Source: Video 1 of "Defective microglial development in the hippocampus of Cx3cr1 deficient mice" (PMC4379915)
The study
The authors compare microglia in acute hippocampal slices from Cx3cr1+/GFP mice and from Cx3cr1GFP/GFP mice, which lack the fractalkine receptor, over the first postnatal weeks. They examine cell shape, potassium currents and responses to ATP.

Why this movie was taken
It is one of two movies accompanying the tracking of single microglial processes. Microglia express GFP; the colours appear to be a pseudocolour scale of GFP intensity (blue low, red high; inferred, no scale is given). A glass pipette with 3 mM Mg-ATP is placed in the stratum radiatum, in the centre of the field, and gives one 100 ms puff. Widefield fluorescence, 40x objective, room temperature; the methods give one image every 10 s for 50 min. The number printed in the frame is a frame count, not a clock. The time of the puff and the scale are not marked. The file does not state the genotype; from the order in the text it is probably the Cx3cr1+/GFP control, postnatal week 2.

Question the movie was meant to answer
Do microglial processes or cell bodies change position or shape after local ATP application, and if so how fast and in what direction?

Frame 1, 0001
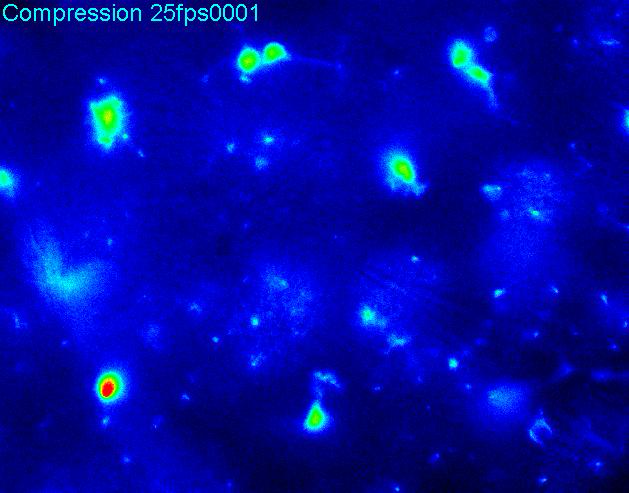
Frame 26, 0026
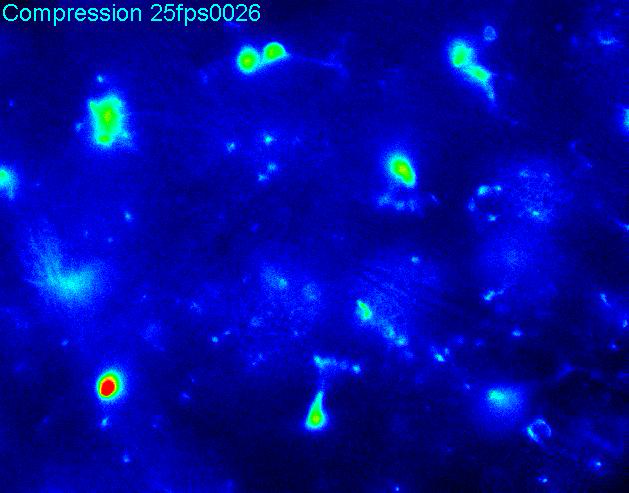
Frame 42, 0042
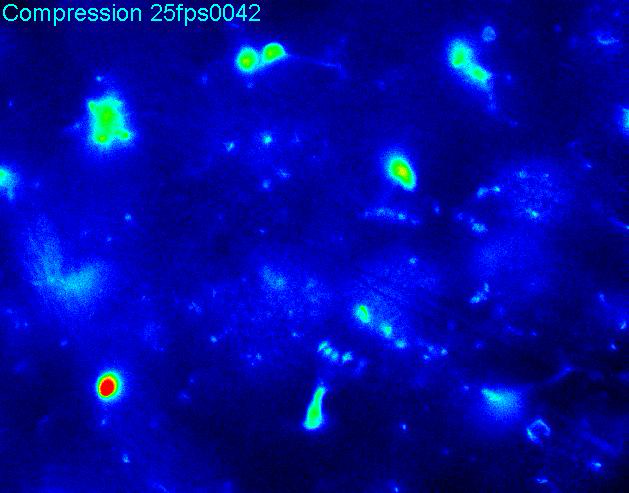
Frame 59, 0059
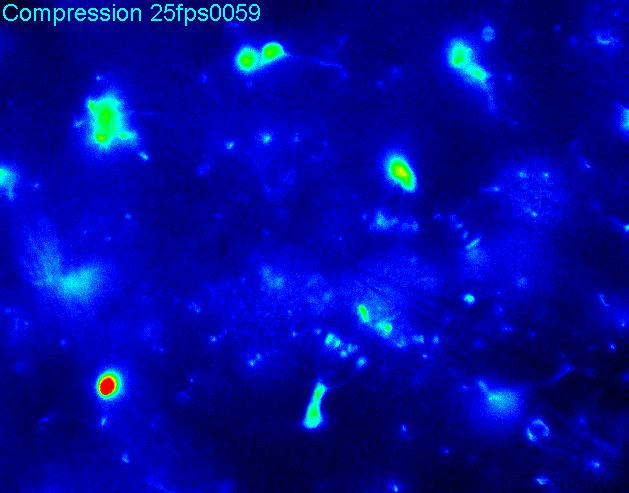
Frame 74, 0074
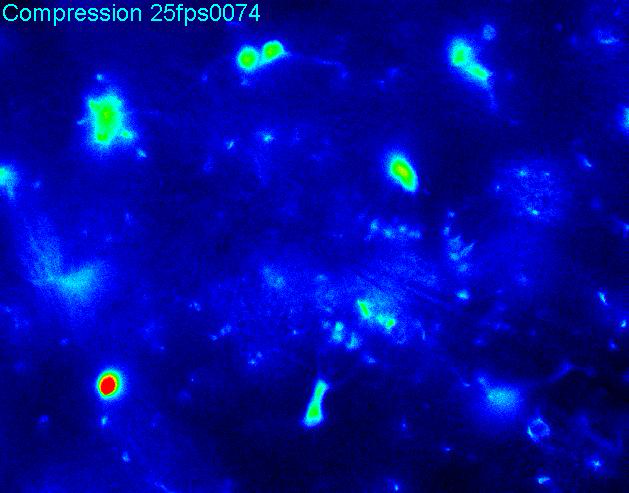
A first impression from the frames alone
The left cell maintains a fan of parallel processes pointing away from the ATP pipette, perhaps toward a second attractor. The notes leave this cell out. It starts as a blurred fan. It then sharpens into a compact body facing the centre, with several nearly parallel threads running up and left to a bright hazy structure at the field edge, clearest from about frame 170. The fan resembles the bundle the teardrop cell sends to the ATP ball, but it points the opposite way. The cell may be committed to another damage site, such as a dying cell or cut surface, or be attached to a neighbour or vessel. Competition between sources could then explain uneven recruitment. Slow focus drift could reveal an existing fan, so growth is less certain than orientation.

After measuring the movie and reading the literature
Microglia's side fan was present from the start
One microglial cell about 90 micrometres from the ATP pipette has a fan of fine threads on one side, but the fan is there from the first frame and changes only slowly, and the body seems to form mainly because it comes into focus, so nothing shows that a rival signal is pulling the cell.

Three limits come first. This is one cell in one movie; the file has no certain baseline before the puff, since the centre changes from frame 1; and the thread pattern in the last frames does not match the first better than chance (0.17-0.55, null 95% 0.59).

Still, a fan of fine threads does leave the hazy microglial cell at the far left. It is visible as haze in frame 1 and, after averaging, as several near-parallel threads in frames 1-12, running from a node beside the body up toward a second cell at the edge. Its orientation is 60-64 degrees at all five times tested, though such coherence is not unusual for this field.

The fan changes slowly and without advancing tips. Profiles 20 frames apart correlate at 0.91 or more; in the teardrop cell's bundle, which really grows, the minima are 0.01-0.60. Followed step by step, 9 of 13 thread crossings last the whole movie, moving sideways by at most 5 px; 4 are lost. Focus change or slow remodelling could explain the mismatch between first and last. Frame 1 resembles the paper's 0 min panel, and at the published 2.4 um/min a 20 um fan would need about 8 minutes, so it very probably predates the puff. That is inference.

The compact body is best explained by focus. Its profile narrows from 63 to 32 px while its right flank stays near x=100. Of eight cells, four sharpen and four soften, mostly lower against upper field. The 17 px centroid shift is therefore not evidence of movement.

The fan lies about 111 degrees from the line to the pipette: sideways and back, not opposite. Late in the movie a short process of the edge cell, pointing at the fan, brightens strongly, so the threads may belong partly to that cell. A faint streak below the body also allows a tissue track.

Nothing measured supports a second attractor: no advancing tips, and the edge body dims. Without markers for damage or vessels it is not excluded. The cell is about 90 um from the tip, beyond most tracked starting positions, so its lack of recruitment does not require competition. Slicing is known to reorient microglia (PMC11208608), an ordinary possible cause, untested here.

The paper does not report this cell; Figure 3A crops it out and Figures 2, 4 and 5 do not show it. The second movie is not a usable test: my scan failed to rank the known fan. What remains is one stable-looking, one-sided cell that did not visibly respond.

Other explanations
(a) Threads belong to, or are shared with, the edge cell, or follow a tissue track past the body: about 40%, overlaps with the best explanation. For: late bright edge-cell process pointing at the fan; faint streak below the body at 60-64 degrees in 3 of 5 windows (coherence 0.31-0.39; the other two 48-51 degrees). Against: threads converge on a node joined to this body by a neck. (b) Real slow remodelling of the fan: about 25%. For: 4 of 13 crossings lost, outer ones drift up to 5 px, end-point match fails. Against: focus also changes. (c) Second attractor (dying cell, cut surface): about 7%. For: polarity. Against: no advancing tips and the edge body dims; no damage marker, so not excluded. (d) Vessel attachment: untestable here, about 10%. (e) Real soma movement toward ATP: about 5% (a check against). (f) Pure optical or compression artefact: about 3%; threads recur in independent averages.

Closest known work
Nearest opened: PMC11208608 (passages): in acute slices microglial bodies and processes move toward the cut surfaces and change shape within hours; process redistribution is reduced by P2Y12 block or loss of CX3CR1, body displacement by loss of CX3CR1 but not substantially by P2Y12 block. Same: GFP microglia in hippocampal slices, orientation by slicing. Differs: no ATP puff, movement in depth. PMC12782555 (passages): reactive microglia in prion-infected slices extend processes, then translocate; here the cell does not. PMC4379915 (source, opened): convergence on ATP only. PMC3084714 (abstract only): model of competing chemoattractants, not microglia. What is left as new: one example of a one-sided fan that does not turn toward distant ATP, with no mechanism.

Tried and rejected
Soma migration from the centroid (right flank fixed). Fan outgrowth with advancing tips (none in kymographs; teardrop bundle is the positive control). Template and first-last profile correlation as proof that the same threads persist (not above chance or not specific). Coherence as proof that the fan stands out (not exceptional for the field). Automatic search for similar fans in video_2 (fails its own positive control). Fan as part of the central dark striations (orientation about 170-20 degrees). A pre-puff baseline inside the file (not established). First intensity conversion returned nothing, redone in a check.

